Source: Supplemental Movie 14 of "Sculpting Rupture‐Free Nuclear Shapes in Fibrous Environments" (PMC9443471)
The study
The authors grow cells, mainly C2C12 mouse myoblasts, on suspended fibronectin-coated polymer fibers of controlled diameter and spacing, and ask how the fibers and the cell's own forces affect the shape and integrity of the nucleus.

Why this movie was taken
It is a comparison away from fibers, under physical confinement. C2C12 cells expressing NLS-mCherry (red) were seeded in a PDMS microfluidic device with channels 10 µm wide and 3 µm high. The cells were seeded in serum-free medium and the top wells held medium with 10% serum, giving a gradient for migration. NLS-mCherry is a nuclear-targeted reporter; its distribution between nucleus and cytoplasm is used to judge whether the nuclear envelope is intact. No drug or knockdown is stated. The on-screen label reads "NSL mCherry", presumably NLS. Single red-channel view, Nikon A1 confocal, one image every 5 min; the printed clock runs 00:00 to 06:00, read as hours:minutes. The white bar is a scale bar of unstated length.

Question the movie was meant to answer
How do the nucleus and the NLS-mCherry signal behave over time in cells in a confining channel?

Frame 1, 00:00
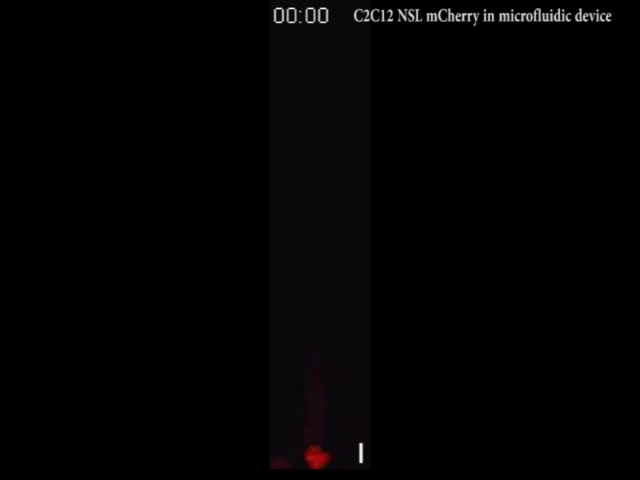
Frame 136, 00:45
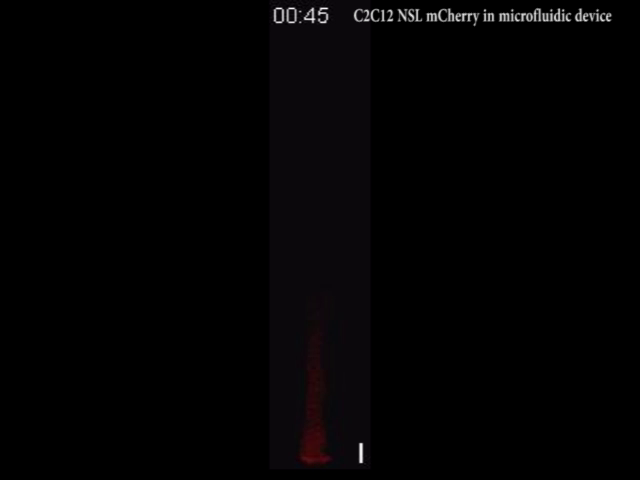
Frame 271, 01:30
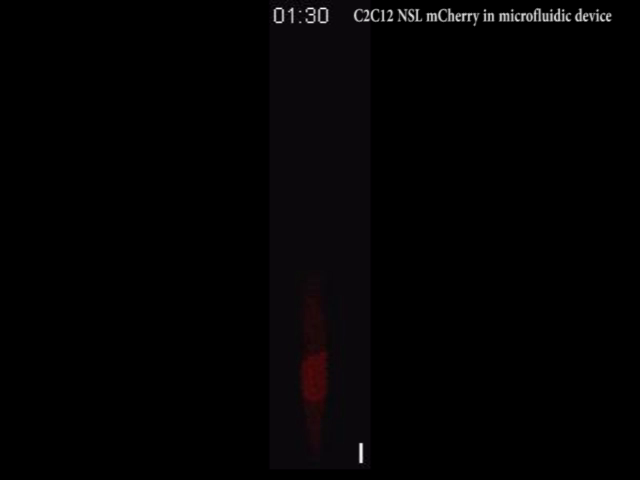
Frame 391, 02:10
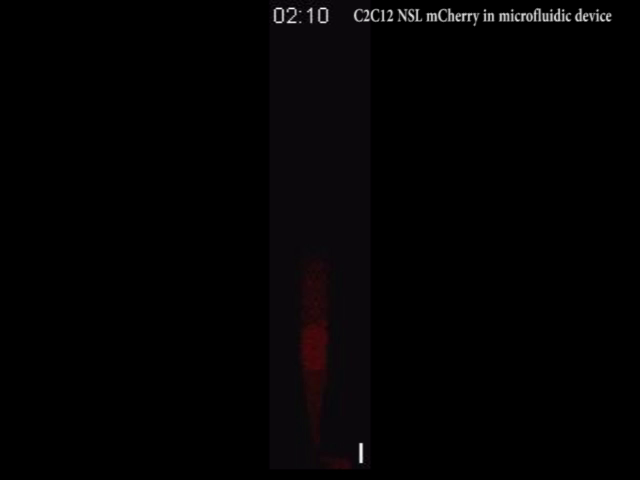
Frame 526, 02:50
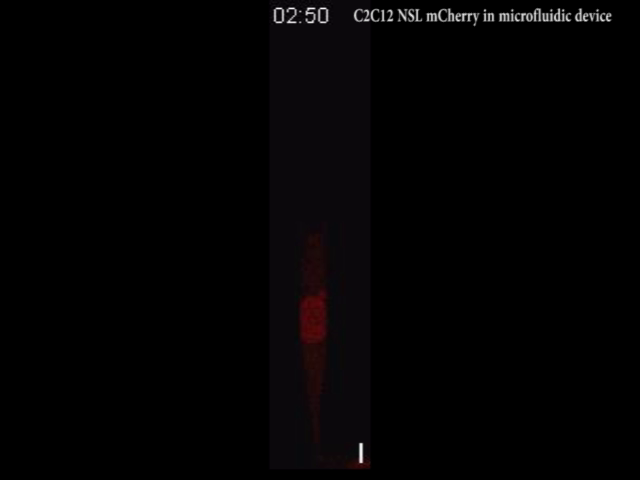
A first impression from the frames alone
Both long nuclear stalls end with a major envelope rupture. Seen: the nucleus sits at the mouth from 00:00 to 00:40, leaks at 00:45 and is inside as a block by 00:50. It stalls again from about 04:40, leaks at 05:20, and then covers about half its length by 05:50, with 10-minute steps at 05:25-05:45 that look larger than its earlier pace. The notes discuss only the second stall. Known: a confined nucleus can build pressure, and losing nucleoplasm makes it easier to deform. Inference: rupture may act as a pressure release that frees a stuck nucleus, or the force surge that frees it may also tear it. The 02:10, 02:40, 04:05 and 04:25 leaks came during steady movement, so rupture would matter only when the nucleus is stuck. This is one cell with two stalls.

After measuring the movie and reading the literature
Nuclear leak came before one cell's restart
In one mouse muscle cell crawling down a narrow channel, the nucleus spilled its contents while entering and again five to ten minutes before the end of its only later pause, but a single usable pause cannot show that the leak set it moving.

What cannot be tested comes first: this is one cell, filmed every five minutes, with two pauses of which one is usable. No test of cause is possible here. The order proposed by the first reader, pause then leak then restart, holds in one of the two pauses.

The second pause is real. From 04:40 to 05:15 the nucleus stood still and slid back about 1 um. At 05:20 its signal fell by 41%, cytoplasm roughly doubled, and the total changed by only 4%, so the reporter left the nucleus. The nucleus stayed put until 05:25, then moved at about 1.5 times its recent pace and covered half its length by 05:50. That pace equals its own speed soon after entry, so it is not exceptional.

The first pause does not fit. The nucleus was outside the channel, partly at the image edge, and already stopped when filming began. Its front had crept forward by about 1.5 um before the cytoplasm brightened at 00:45. By the reader's criterion this counts against release.

The claim that leaks in transit do not matter is also doubtful. Four of five sharp leaks came with a larger step than the one before (p = 0.037, chosen after the fact), but another comparison gave p = 0.11, and sustained speed rose after only two of four transit leaks. This suggests, weakly, that tearing and surging share a cause rather than that rupture frees the nucleus.

At the nuclear tip a bleb fills and empties. It reached its highest signal just before the 05:20 leak, which favours a pressure reading. It also filled before the leaks at 04:05 and 04:25, in motion, so filling is not special to a stuck nucleus. The nucleus was not narrowed during the pause and not shorter after the leak; the visible leading edge paused too, then appeared further forward in the leak interval itself, which may be only brighter reporter. Repeated rupture at one bleb is known.

The source paper marks both leaks on this same cell in Fig S13c but, in the passages read, says only that confinement causes rupture. Fig 5 and Fig S12 show fibres and flat surfaces only. The nearest paper, from co-authors' laboratory, already proposes that rupture aids confined migration through released activators in another cell type. What remains is a single timed example, a modest lead.

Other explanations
1. Escaped nuclear activators (Ect2, anillin) raise contractility and restart the cell: about 15%. For: the delay, then about 1.5x pace; mechanism proposed in HT-1080 cells in 10 x 3 um channels. Against: no sustained speed-up after 2 of 4 transit drops; untested here.
2. Mechanical pressure release frees the nucleus: about 10%. For: bleb signal relative to the nucleus rose 110 to 190 (04:45-05:15), the highest value measured, then fell to 52 at 05:20; nuclear length rose 44.9 px (04:55) to 48.0. Against: the bleb also filled before transit leaks (152 before 04:05, 132 before 04:25), so filling is not special to being stuck; it was already 142 at 04:40 and length was 48.0 at 04:25 in motion; nuclear length did not fall after the leak (51.3, 49.3, 48.7); no narrowing was seen. Height and pressure were not measured.
3. Coincidence: about 18%. By circular shift, some N/C drop falls at 05:15-05:25 with chance 0.39 (8 drops) or 0.24 (5 sharp drops); the largest drop landing there has chance 0.048, post hoc.
4. Focus, display or codec artefact: about 2%. Signal conserved at 05:20; positions mostly stable within time points, except small shifts such as 02:35 and a switch on the last decoded frame of 05:30 and 05:40.

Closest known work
Nearest: PMC12404997 (opened by keyword passages) and its preprint PMC10802709, from the Konstantopoulos group, who co-author the source paper. HT-1080 cells, 10 x 3 um PDMS channels, NLS-mCherry, multiple ruptures; blebbing often coincided with or followed rupture, and escaped nuclear constituents were proposed to raise RhoA/myosin and aid entry and migration; dual mutants entered later. Same: device size, reporter, rupture linked to motility. Left as new: timing of rupture against the end of a pause, in one C2C12 cell; no passage I read tests this.
PMC13761373 (opened by keyword): blebs form first and are repeated rupture sites; covers the bleb seen here; no channel migration.
PMC5896979 (opened by keyword): tracks transit time and rupture; no rupture-then-release result in the passages read.
PMC12583611 (opened by keyword): nothing relevant on speed.
PMC4796365 (abstract only): actin disrupts lamina to help passage.
PMC4833568 (Denais 2016) not available. Mistriotis 2019 seen only as a reference.

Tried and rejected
Leak as focus or gain loss: rejected, signal conserved at 05:20. Codec lag: mostly rejected. Edge bias as contrast falls: a second edge method agreed, r = 0.97, but it uses gradients of the same profile, so small step differences at leaks remain open to bias. Lag tests: one lag of seven reached p = 0.04 uncorrected, treated as chance. My first statement that bleb area grew 95 to 153 px in the pause was selective: it was already 127 at 04:40 and 142 at 04:00, so I re-measured bleb signal. Brightness loss at entry as leak size: rejected, since entering a 3 um-high channel also dims the nucleus. The tracker flags the visible 04:45-05:25 pause as the only slow stretch.

